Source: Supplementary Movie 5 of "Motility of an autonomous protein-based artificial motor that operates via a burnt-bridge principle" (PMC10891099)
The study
The authors build a synthetic motor, the "Lawnmower", from a 2.8 µm microsphere coated with the protease trypsin, which can cut peptides displayed on a surface. They track such beads on peptide-coated and peptide-free ("bare") surfaces, both on open 2D surfaces and in narrow channels. No cells are involved.

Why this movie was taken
It is the bare-channel control. The channel floors carry the F127 polymer brush without peptide; according to the methods, the particles are unmodified beads without trypsin. The channels (about 2.2 µm wide, 0.5 µm deep, polymer resist walls, SiO2 floor) all have one orientation and appear as long vertical dark lines; the beads are small dark spots. The dense beads (1.6 g/cm3) are held down by gravity. Single-panel greyscale brightfield in reflected light, 40x objective, no fluorescent marker. Imaged at 1 frame/s, played at 50 frames/s; many frames in this file are near-duplicates, so file frames may not equal seconds. No clock is printed. Scale bar 50 µm.

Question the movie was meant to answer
How do particles behave over time in channels that carry no peptide, along and across the channel direction?

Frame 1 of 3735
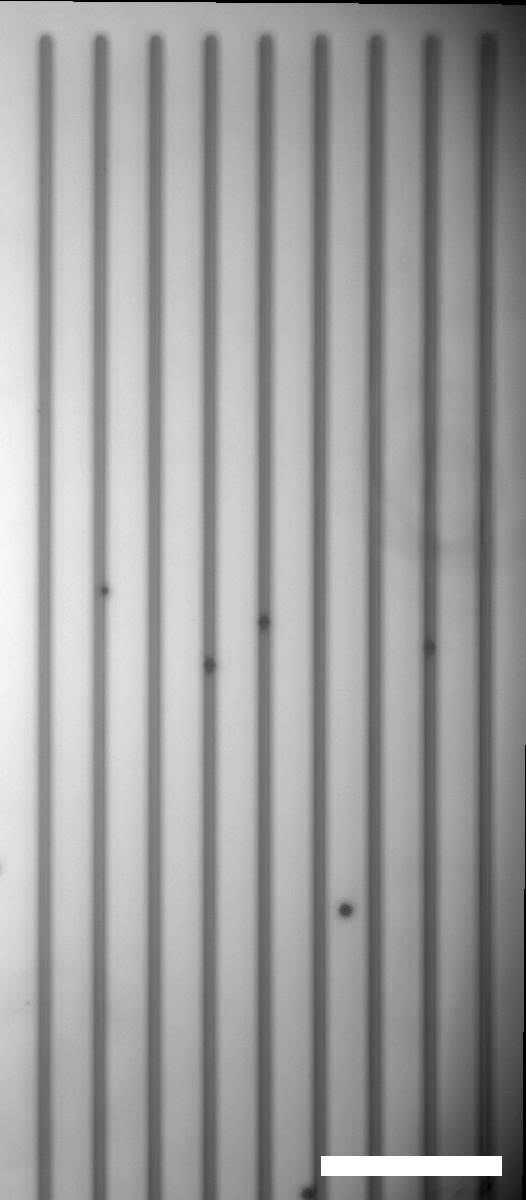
The system is a passive colloid: 2.8 µm beads without trypsin, resting in channels whose floors carry an F127 brush but no peptide. In the Lawnmower, trypsin on the bead would bind and cut surface peptides, leaving cut substrate behind and possibly biasing the bead toward uncut peptide. Here both enzyme and substrate are missing, so thermal kicks should drive the motion, apart from any drift, tilt or nonspecific sticking.

Gravity and geometry supply the guidance. A 2.8 µm sphere bridging a 2.2 µm channel sags about 0.5 µm below the rim, just enough to reach the floor. From its density I estimate a buoyant weight near 70 fN, so lifting out costs roughly 8 kT: escape should be uncommon, while diffusion along the channel remains free. The test is whether beads wander along the axis without direction while staying confined across it.

At the start, three beads sit on the channel lines, well separated and probably seated. A smaller, fainter spot lies against one wall of another channel and may be an atypical particle or debris. One bead rests on the resist between channels, outside the guide, and another is cut off at the lower edge. A single frame cannot show which are mobile.

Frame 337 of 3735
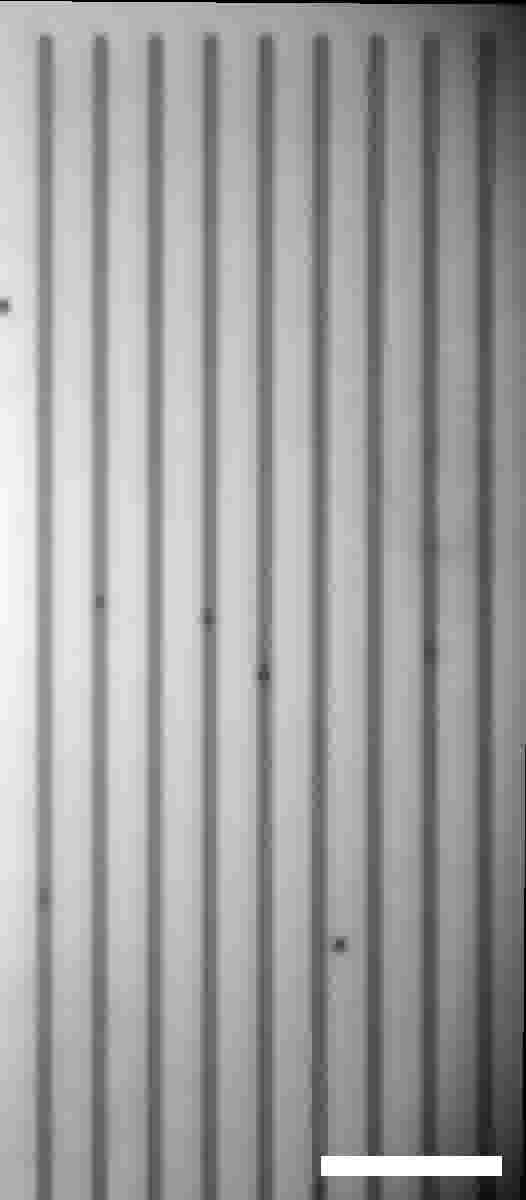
The beads are behaving as thermally driven particles. The two neighbouring channel beads travelled roughly 12 and 15 µm in opposite directions, one toward the channel ends and one away, and each later backtracked slightly; the bead three channels over jittered without net travel. Opposite motion in adjacent channels argues against a common flow or tilt as the main driver, although a weak drift could be superimposed.

The channels also act as gravity traps. A bead that started at the edge of view wandered across the resist, reached the outermost channel and stayed there, becoming fainter, probably because it settled lower. The unguided bead on the resist also moved, mainly parallel to the channels but without entering one.

Confinement looks leakier than my 8 kT estimate suggested: one channel bead repeatedly shifted to the rim, darker, then returned, perhaps partly unseated. The small particle I suspected was debris is mobile; it strayed onto the resist and came back, as expected if it is held weakly.

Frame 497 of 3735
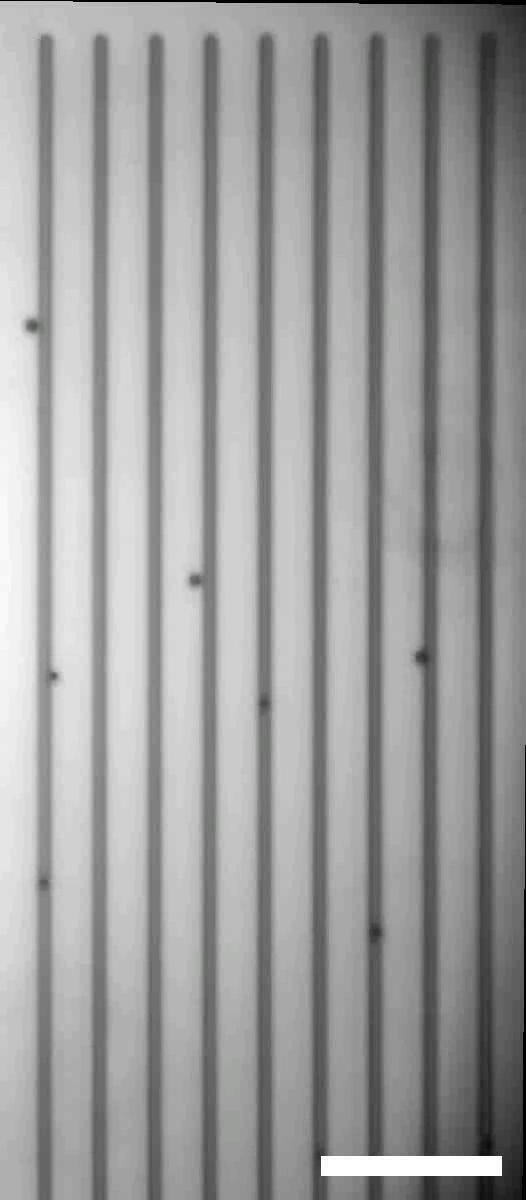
Gravity holds these beads in the channels only temporarily, and this interval shows both capture and escape. The unguided bead crossed the resist, dropped into the neighbouring channel about a quarter of the way in and was still there at the end, its motion across the channel mostly suppressed. Conversely, a mid-field bead moved fully onto the resist late in the interval, about 4 µm from its channel axis. It is not the bead that had kept shifting to its rim, which stayed seated, but that bead's neighbour. The formerly jittering bead climbed about 3 µm to a rim. The small particle left its channel and crossed some 13 µm of resist to the next one, so it is only weakly trapped.

I called escape uncommon at 8 kT; that was too strong. Thermal kicks are frequent enough that such a barrier may be crossed within minutes, and rounded resist edges would lower it further.

Both late exits went the same way, but the captured bead and the edge bead moved oppositely, arguing against one sideways flow. Along the axis, neighbouring beads again moved opposite ways by roughly 8–11 µm, consistent with diffusion.

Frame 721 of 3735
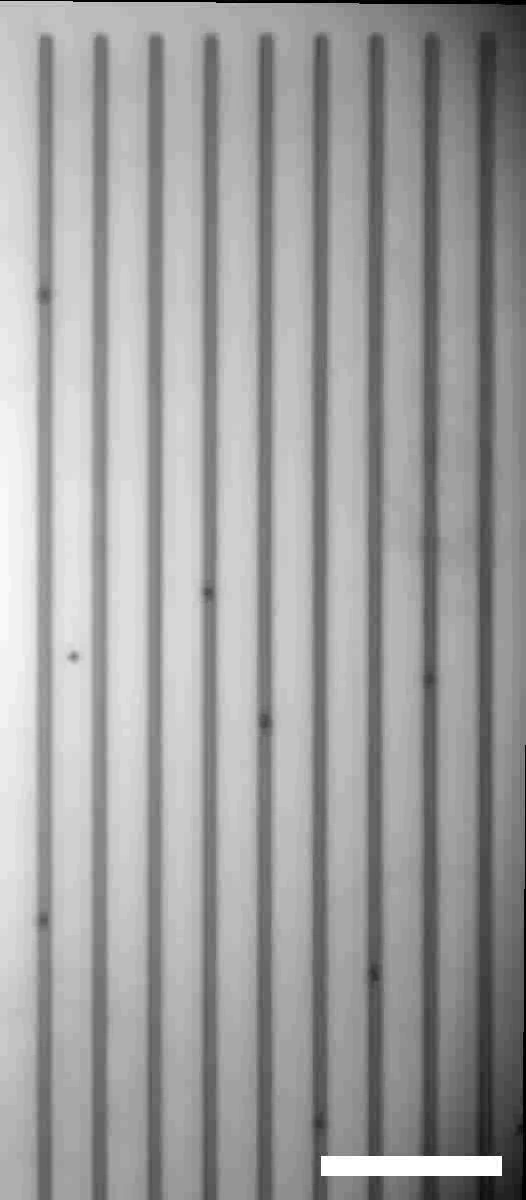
Capture dominates this interval. Two beads that had left or climbed out of their channels fell back into them: the rim-perched bead reseated early, and the bead out on the resist wandered up to about 7 µm before slipping in late. The newcomer beside the outermost channel, which came from the open area, dropped in almost at once and stayed. Each became fainter or less distinct, consistent with settling lower. Prompt return is what random motion near a gravity trap should give, since a bead that has just escaped is still close enough to diffuse back.

Escape continues too: the bead near the lower corner left its channel early and stayed on resist, moving opposite to the earlier exits. The small particle was held for a while, then escaped to about 8 µm from the axis, so its trap is probably shallower.

Two beads in the same outermost channel separated, one moving about 8 µm toward the channel end and the other 10 µm away, which argues against flow along that channel. However, more seated beads moved away from the ends than toward them, so weak drift remains possible.

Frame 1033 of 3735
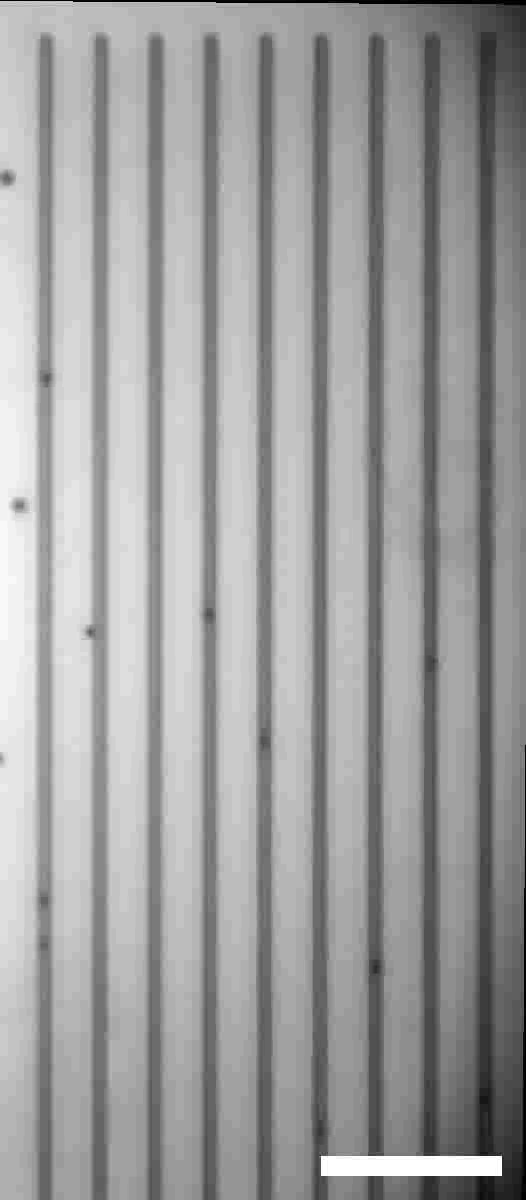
Random wandering and capture by the channels continue, now with new beads arriving. Four enter from the open area beside the outermost channel; one diffuses to that channel and drops in near a resident bead, becoming fainter. They stay separate, about 12 µm apart at the end, with no sign of sticking. All newcomers enter from one side, which may reflect a bead reservoir there. Sideways flow explains this less well, because the bead at the lower corner drifts the opposite way and is recaptured by its channel.

Trapping remains reversible: a mid-field bead climbs to its rim, darkens, then reseats. The small particle visits one channel, leaves, revisits it and reaches the next channel's wall, supporting a shallower trap.

Along the axis, the upper bead in the outermost channel reverses its earlier direction and runs about 23 µm away from the end, long for diffusion alone. Others move 2–7 µm in either direction, so a strong common drift is unlikely, though local drift remains possible.

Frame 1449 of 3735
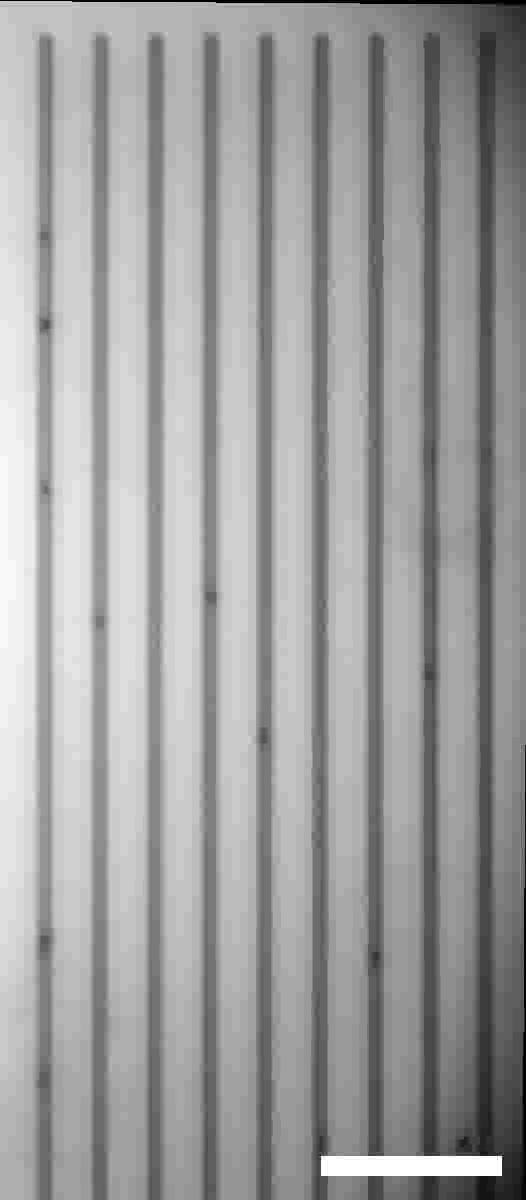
The outermost channel acts as a gravity sink: three beads from the open area, two present at the start and one appearing lower down later, fall into it and are all still there at the end. Single-file encounters follow. The lower pair, about 12–13 µm apart at first, closes in and repeatedly meets, drawing apart again to 12 µm before closing once more. In the last fifth they mostly merge into one elongated spot, but still open briefly to 5–6 µm. Because they cannot easily pass each other and keep parting, this looks like crowding rather than adhesion.

Escape continues: the lower-corner bead climbs out again, to the inner side, and stays about 6 µm out on the resist. The small particle reaches the outermost channel, strays across it, is held there briefly, and returns to drop into the next, so a channel holds it only for a short time.

The bead that ran 23 µm away from the channel end now goes back about 14 µm, mostly in one burst. Another bead goes out some 13 µm and returns. Such reversals fit diffusion better than steady drift, though the burst is unusually large.

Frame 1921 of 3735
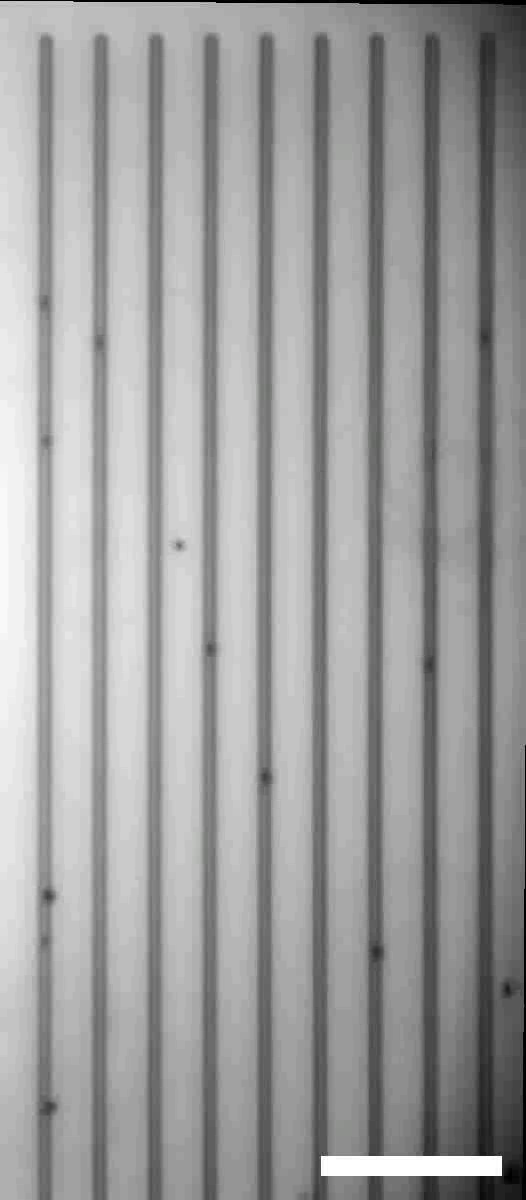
The close pair in the outermost channel keeps touching and parting, opening once to about 9 µm, and finally comes apart late: its beads end about 13 µm apart, the darker one shifted to the rim. Crowding, or adhesion weak enough for thermal motion to break, therefore fits better than permanent sticking, and the non-adhesive F127 brush probably helps.

Trapping stays reversible. Another bead in that channel climbs out, lingers on the resist for nearly half the interval, then drops into the next channel and is held, so escape can lead to a neighbouring trap as well as the original one. A mid-field bead makes a brief excursion of about 4 µm and returns. The small particle leaves its channel at once, runs roughly 20 µm parallel to it on the resist, then dips in and out of the following channel before crossing it, consistent with a shallow trap and faster diffusion.

A new bead enters from the opposite side and is captured by the channel there, and a second follows and is still on the resist, so my one-sided reservoir was too narrow a picture.

Along the axis, two beads in the outermost channel approach each other, moving 19 and 13 µm oppositely. Two mid-field beads move 10–14 µm away from the ends, while others barely shift: random motion remains the better explanation than a common drift.

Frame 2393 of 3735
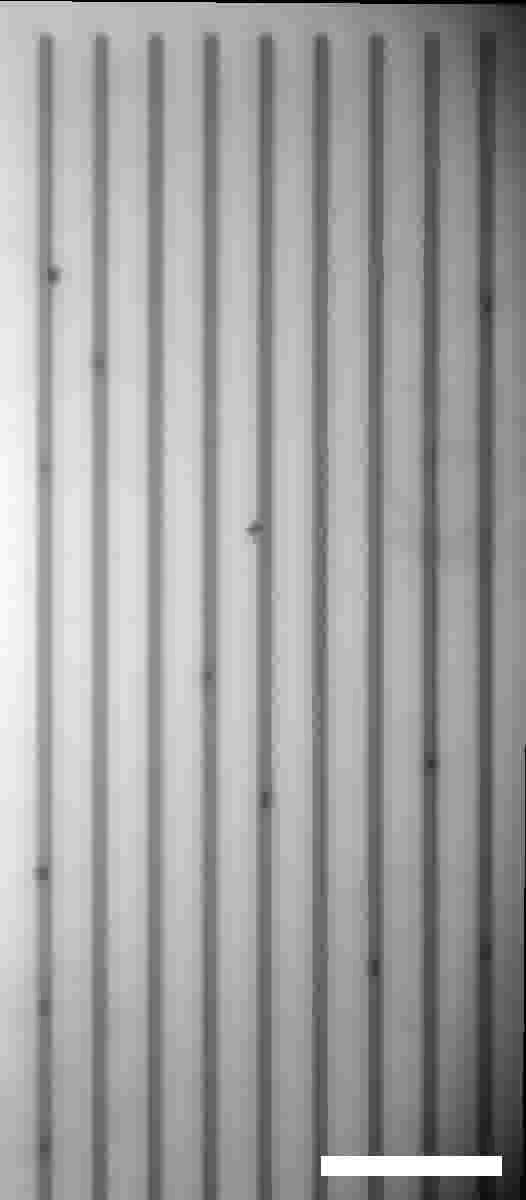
Confinement remains a balance of capture and escape. The bead out on the resist beside the last channel drops in early and stays there, so that channel now holds two well-separated beads. The bead in the second channel briefly darkens and shifts about 4 µm past the rim, then reseats, while the uppermost bead of the outermost channel climbs about 2 µm sideways by the end. The small particle crosses a channel, returns to it for a while, then reaches the next channel's wall, again fitting a shallow trap.

The former close pair is now about 37 µm apart, further weakening lasting adhesion.

Along the axis, the outermost-channel beads move both ways, two toward the channel ends and three away. One bead in the second-to-last channel jitters, then runs roughly 27 µm away from the ends, while the two in the last channel move 8–10 µm toward them. Most beads again moved away from the ends, but their average outward shift, about 5 µm, is only about 1.5 times the chance scatter expected for twelve independent random walks. This looks diffusive; a weak superimposed drift or slight tilt is possible but not required.

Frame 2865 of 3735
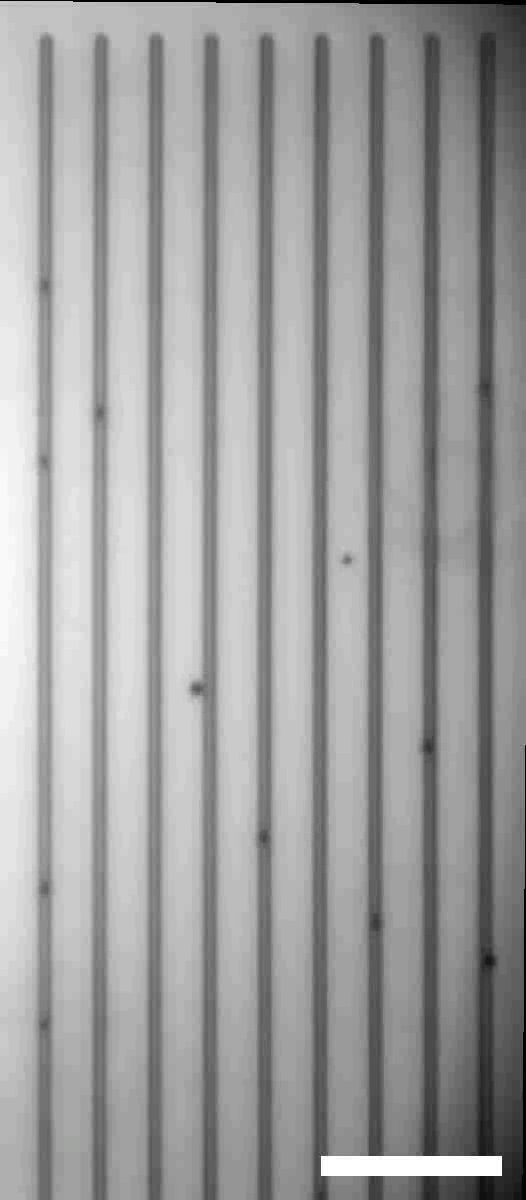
Thermal motion keeps unseating beads that gravity then recaptures. The uppermost bead of the outermost channel first reseats, then climbs out on the open side to nearly 8 µm from the axis, and is back in the channel by the last part of the interval. Late on, three more escape in quick succession: the fifth-channel bead and the second-channel bead each stray about 6 µm and drop back, fading as they settle, while the fourth-channel bead is still about 4 µm out on the resist at the end. These excursions all lead toward the open side, but the small particle crosses the other way, so a crossflow is not needed.

The small particle enters one channel, leaves on the side it came from, then crosses that channel and the next without being held, again fitting a shallow trap.

Along the axis, one bead moves 12 µm toward the channel ends and two others 3–5 µm, while eight move away, by about 2–14 µm and in one case 23 µm. The average outward shift, about 4 µm, is close to the chance scatter for eleven independent walks, so a weak drift or tilt stays possible but this interval does not make it more likely. Without trypsin or peptide, the motion cannot be enzymatic propulsion.

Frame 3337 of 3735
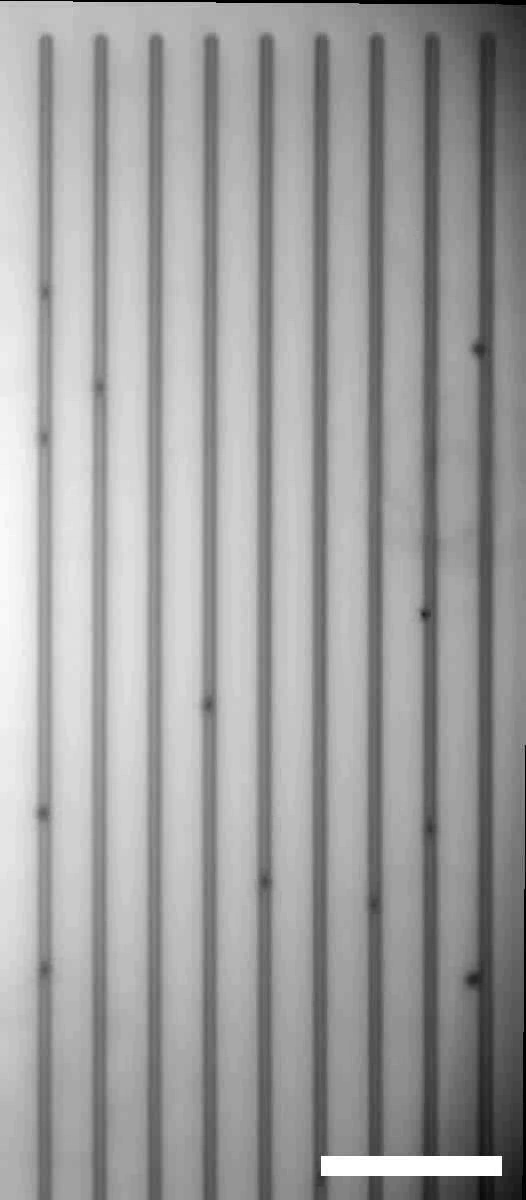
Gravity keeps recapturing beads that thermal motion unseats. The mid-field bead out on the resist slips back early, fading as it settles. In the second-to-last channel a bead escapes and strays about 10 µm sideways, past the midpoint to the neighbouring channel, for nearly half the interval, yet returns to its own channel. In the last channel, the lower bead appears first on one side and later about 7 µm out on the other, ending about 3–4 µm off-axis, while the upper one shifts to a rim. Excursions to both sides of one channel argue against crossflow there. The small particle crosses one channel and reaches the next, as expected for its shallow trap.

Along the axis, six beads end nearer the channel ends, by about 6–22 µm, and five farther away, by 2–23 µm. The earlier majority away from the ends is not repeated, and this near-even split is what independent walks give. One bead travels out, back and out again, as in diffusion. Still, the two lower beads in the outermost channel moved about 22 and 14 µm toward the end, so a local or changing drift remains possible.

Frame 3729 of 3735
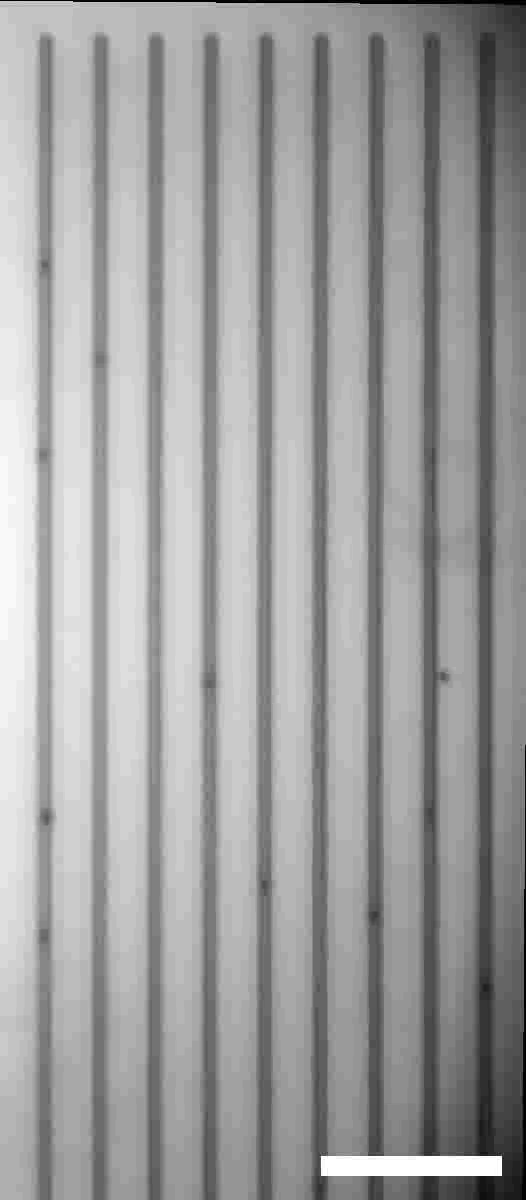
Thermal motion and gravity still set the outcome, and this last interval shows escape, recapture and loss. In the last channel, the bead perched on the inner rim crosses to the opposite side early. It strays about 10 µm onto the resist, slips out of view for a moment, comes back nearer the channel without being caught, and later disappears for good, probably having diffused past the edge of view. Its lower neighbour reseats early and stays put. What I take to be the small particle lingers on resist, drops into the second-to-last channel for about half the interval, then emerges on the other side, so even its shallow trap can hold it for a while.

Along the axis, five seated beads end 3–9 µm nearer the channel ends and five end 1–4 µm farther away. One mid-field bead moves about 6 µm out before returning 12 µm. The even split again gives no support for a common drift, though a small or changing one cannot be excluded. As a control, these channels guide diffusion without clear directionality, and their confinement is reversible.

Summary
This system has no cells. It is a passive colloid in which thermal kicks move dense beads and gravity pulls them into shallow channels. With neither trypsin nor peptide, no cutting can drive the motion. By frame 337, neighbouring beads had moved about 13 µm in opposite directions along their channels, and a bead from the edge of view had settled in the outermost channel. By frame 497 another bead had dropped in from the resist while one had climbed out; by frame 721 two had been recaptured and a newcomer caught. Between frames 721 and 1449 beads arrived from the open area, and the outermost channel filled. Two of its beads met repeatedly from about frame 1200, often too close to resolve but parting in between, then separated for good near frame 1900. Excursions of about 3–10 µm and recaptures continued to the end, and one escaped bead left view after frame 3337. A smaller, fainter particle repeatedly crossed channels. If one file frame is one second, the movie lasts about 62 minutes, but the file's timing is uncertain.

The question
Without peptide, the beads diffuse along the channels without a shared direction and are held across them only reversibly. Across the channels, capture (frames 497, 1449), escape (497, 2865) and return (721, 3337) all appear; beads spend most of their time seated. Along the channels, their mean squared displacement grows in proportion to elapsed frames, at about 0.13 µm² per file frame as a diffusion coefficient. Displacements of different beads are essentially uncorrelated, which argues against common flow or stage motion. The average outward bias, about 18 ± 10 µm over the whole movie, is not clearly different from zero, so a weak drift cannot be excluded. No bead shows a lasting stop. In the paper's peptide-channel movie with trypsin beads, by contrast, many particles keep their places for hundreds of frames, although that movie also contains debris and aggregates. The contrast suggests that the stops there come from binding to peptide, but with bare beads here and trypsin beads there, it does not separate peptide from enzyme.

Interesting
First, the channels leak. More than a dozen escapes occur, and one full-sized bead changed channels by frame 1921. After capture, beads are out on the resist only roughly 5–10% of the time. Weighing that against the wide resist and narrow channel, I would guess a barrier near 6 kT, not far from my 8 kT estimate; rounded rims could explain the difference. For comparison, 10.4 µm beads in similarly shallow gravity traps face barriers of hundreds of kT and do not hop thermally (PMC4740443). Varying channel depth or bead density while measuring dwell times would test this. The small particle diffuses about three times faster and is held more briefly, so size matters too.

Second, the beads move faster than they should if a file frame is one second. A 2.8 µm bead in bulk water should diffuse at about 0.17 µm²/s, and Faxén's near-wall formula (PMC11894793) predicts roughly 0.06–0.07 for a bead some 60–100 nm above the floor. The measured 0.13 could mean that a file frame spans about two seconds, or that the beads ride higher than I assume. The fifth-channel bead's 73 µm net run is then about 2.4 times the 31 µm typical for diffusion over the movie: uncommon, but it does not by itself require flow. My confidence in the diffusion is good, in the timing low. Verified timestamps and tracer particles would settle it.

Third, the close pair kept meeting and parting, which suggests crowding with little adhesion, perhaps limited by F127. This is one pair, so confidence is moderate. Tracking many encounters at different salt concentrations, with and without F127, would test it.

